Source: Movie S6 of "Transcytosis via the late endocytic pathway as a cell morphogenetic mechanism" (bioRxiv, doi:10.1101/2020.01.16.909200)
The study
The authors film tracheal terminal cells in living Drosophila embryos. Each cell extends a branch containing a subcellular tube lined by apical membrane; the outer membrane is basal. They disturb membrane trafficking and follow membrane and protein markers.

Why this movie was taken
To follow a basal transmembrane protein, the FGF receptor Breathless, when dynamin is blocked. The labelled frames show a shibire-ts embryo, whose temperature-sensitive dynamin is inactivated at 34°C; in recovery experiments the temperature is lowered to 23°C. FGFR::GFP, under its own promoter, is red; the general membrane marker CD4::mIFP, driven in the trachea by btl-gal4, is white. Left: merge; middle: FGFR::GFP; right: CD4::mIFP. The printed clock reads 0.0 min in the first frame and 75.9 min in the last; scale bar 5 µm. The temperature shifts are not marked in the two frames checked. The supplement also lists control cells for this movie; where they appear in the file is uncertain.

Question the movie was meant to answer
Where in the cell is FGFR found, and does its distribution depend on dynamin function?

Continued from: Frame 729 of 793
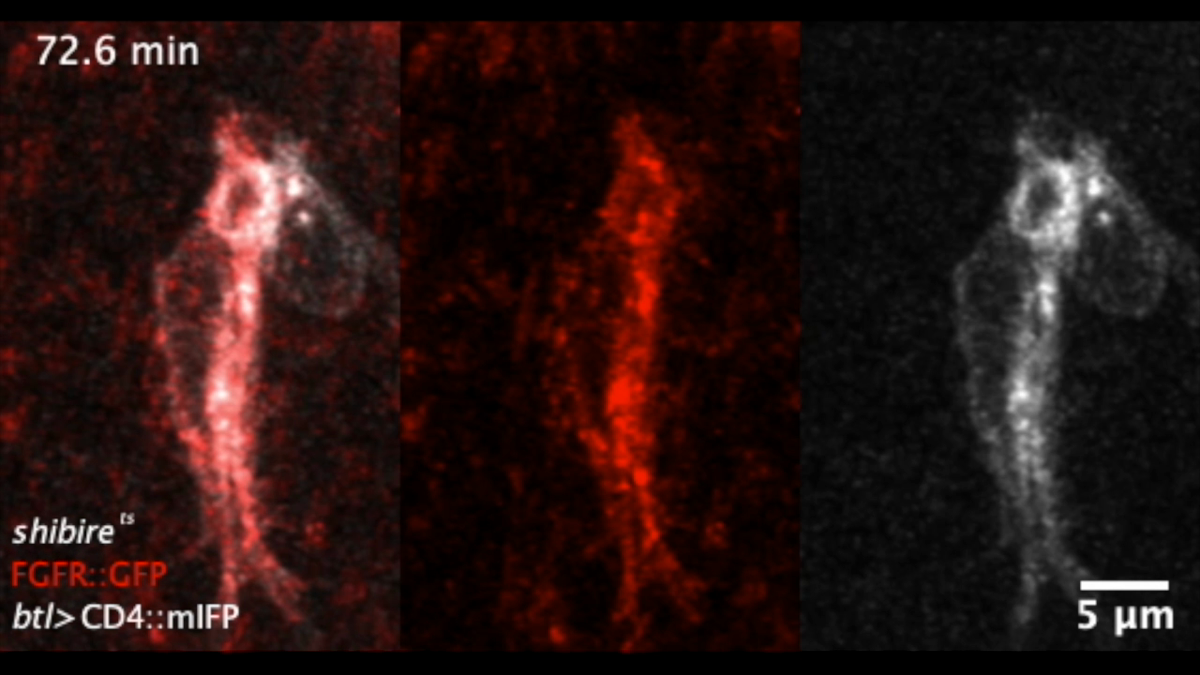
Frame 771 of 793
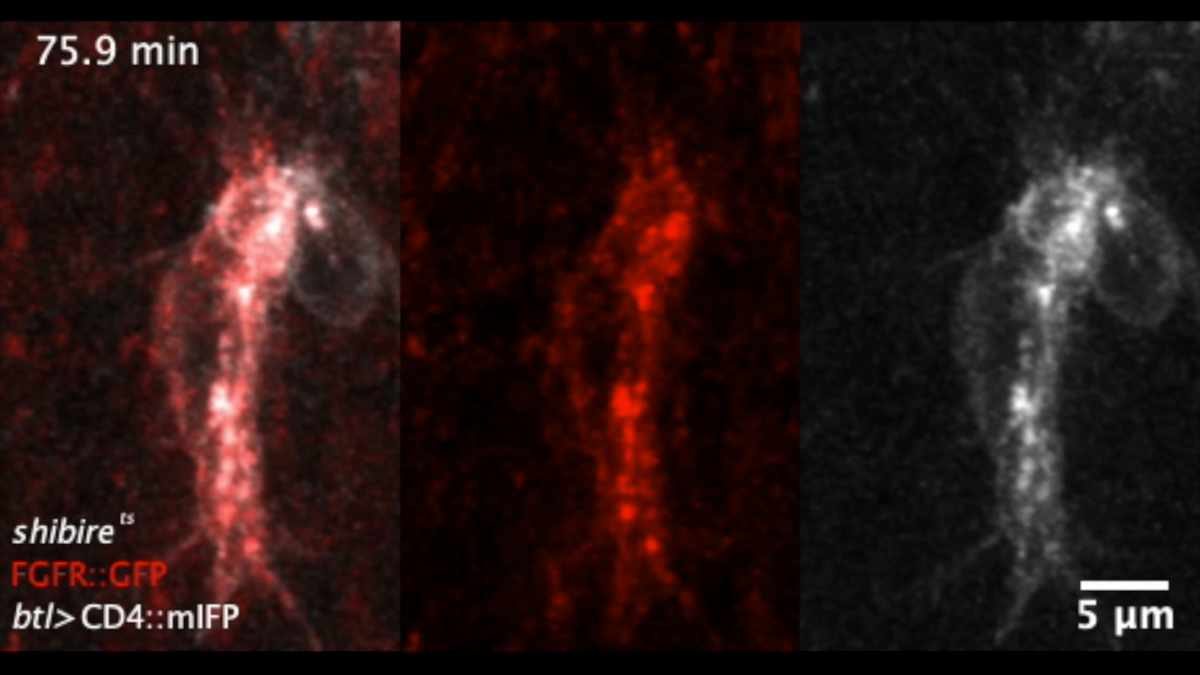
The terminal cell ends about 30 minutes into recovery with its receptor pool divided. The near-continuous column has resolved into a compact focus midway along the branch, small puncta up to about 8 µm ahead of it, and a mass beside the neighbouring cell, where receptor was already bright at 69.3 min. CD4::mIFP is bright in the midway focus and the mass, and clumped toward the front, so much of this receptor still sits in packed membrane. Dynamin retrieving receptor from an overgrown tube would fit, as would scission of infoldings into endosomes, or resumed sorting in compartments that were already internal.

Between the mass and midway focus, both markers form two thin parallel lines, much like the paired lines of the control's tube, so a lumen probably runs here. The long-standing ring has partly filled in, by folding membrane or a depth change.

The forked front becomes broader, with fine filopodia splaying sideways, so exploration continues. Breathless has gone from one large mass to several pools without clearing, and the cell now resembles the control in shape, with receptor puncta toward the branch tip. It still overlaps CD4::mIFP more than in the control. This supports a dynamin-dependent distribution, but the control was not stage-matched, and stretching and ordinary trafficking cannot be excluded.

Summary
The terminal cell uses Breathless at its basal surface to sense FGF, while the tube inside its branch is lined by apical membrane. Secretion, endocytosis, recycling and degradation should together set where the receptor lies, and dynamin contributes by cutting endocytic vesicles free.

The control cell, shown first, spreads receptor over its surface and filopodia, with one to three bright bodies near the tube tip and little along the tube. In the shibire cell, titled dynamin inactivation, Breathless formed a mesh at 0.0 min. An inner focus appeared by 19.8 min, became a row of clumps at 29.7 min, and gathered into a mass of about 3 by 5 µm by 46.2 min. The mass contained dense CD4::mIFP membrane and lay at the end of an arch matching the control tube's course, while receptor remained on the edge and filopodia.

The recovery sequence resumed at 46.2 min with the same cell. The pool persisted and peaked at 59.4 min, loosened from 62.7 min, and spread along the lengthening branch. By 75.9 min receptor occupied a midway focus, smaller puncta and a mass near the neighbouring cell. Receptor held in overgrown tube membrane and later retrieved fits the position best; unsevered basal infoldings or enlarged endosomes also fit, since no connection to tube or surface and no scission event was resolved.

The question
FGFR lies on the terminal cell's basal protrusions and in internal pools. Its distribution probably depends on dynamin. In the control (frames 61–209) the brightest structures hold about 5–12% of the cell's receptor signal, as small separate bodies. In the shibire cell that share rises from about 2% at 13.2 min (frame 363) to about 27% in and around a large mass at 46.2 min (483), while signal in the rest of the cell barely changes. During titled recovery the share first reaches about a third (681, 59.4 min), then falls to about 17%, divided among several pools (741–771). Receptor and CD4::mIFP also overlap increasingly, and still do at the end. The control is older and covers only 14 minutes, the temperature shifts are unmarked, and stretching, depth and display saturation limit these comparisons. Total receptor was not shown to fall, nor the surface to empty. The movie cannot separate tube from other internal membrane; a companion movie with PH::GFP, where a similar internal mass resolves into a tube during recovery, favours the tube. If so, basal receptor may pass through the tube membrane before dynamin sends it to the surface, which is the authors' model.

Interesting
1. A neighbouring tracheal cell carries btl-driven CD4::mIFP but little FGFR::GFP (clear at 29.7 and 75.9 min, and beside the control cell). Fusion cells stop expressing Breathless (PMC7056964), and Gal4 and CD4 may outlast btl transcription. I am fairly sure of the difference, less so of the cell's identity. A fusion-cell marker and a btl transcription reporter could test this.

2. Filopodia keep forming while the inner pool grows, one reaching about 11 µm at 46.2 min. Protrusion may not immediately need full dynamin activity, or residual activity may suffice. I am confident about protrusion, less so about how complete the block is. Filopodial rates in temperature-matched controls, with an uptake assay confirming the block, would test it.

3. The pool keeps brightening for about 13 minutes of recovery before it loosens, and separate receptor puncta then appear toward the front, as in the control. Retrieval may lag behind restored dynamin, or the cell may only have been crowded and then stretched. My confidence is low. A lumen marker with Rab5, Rab7 and Rab11, and embryos kept at 34°C, could separate these.

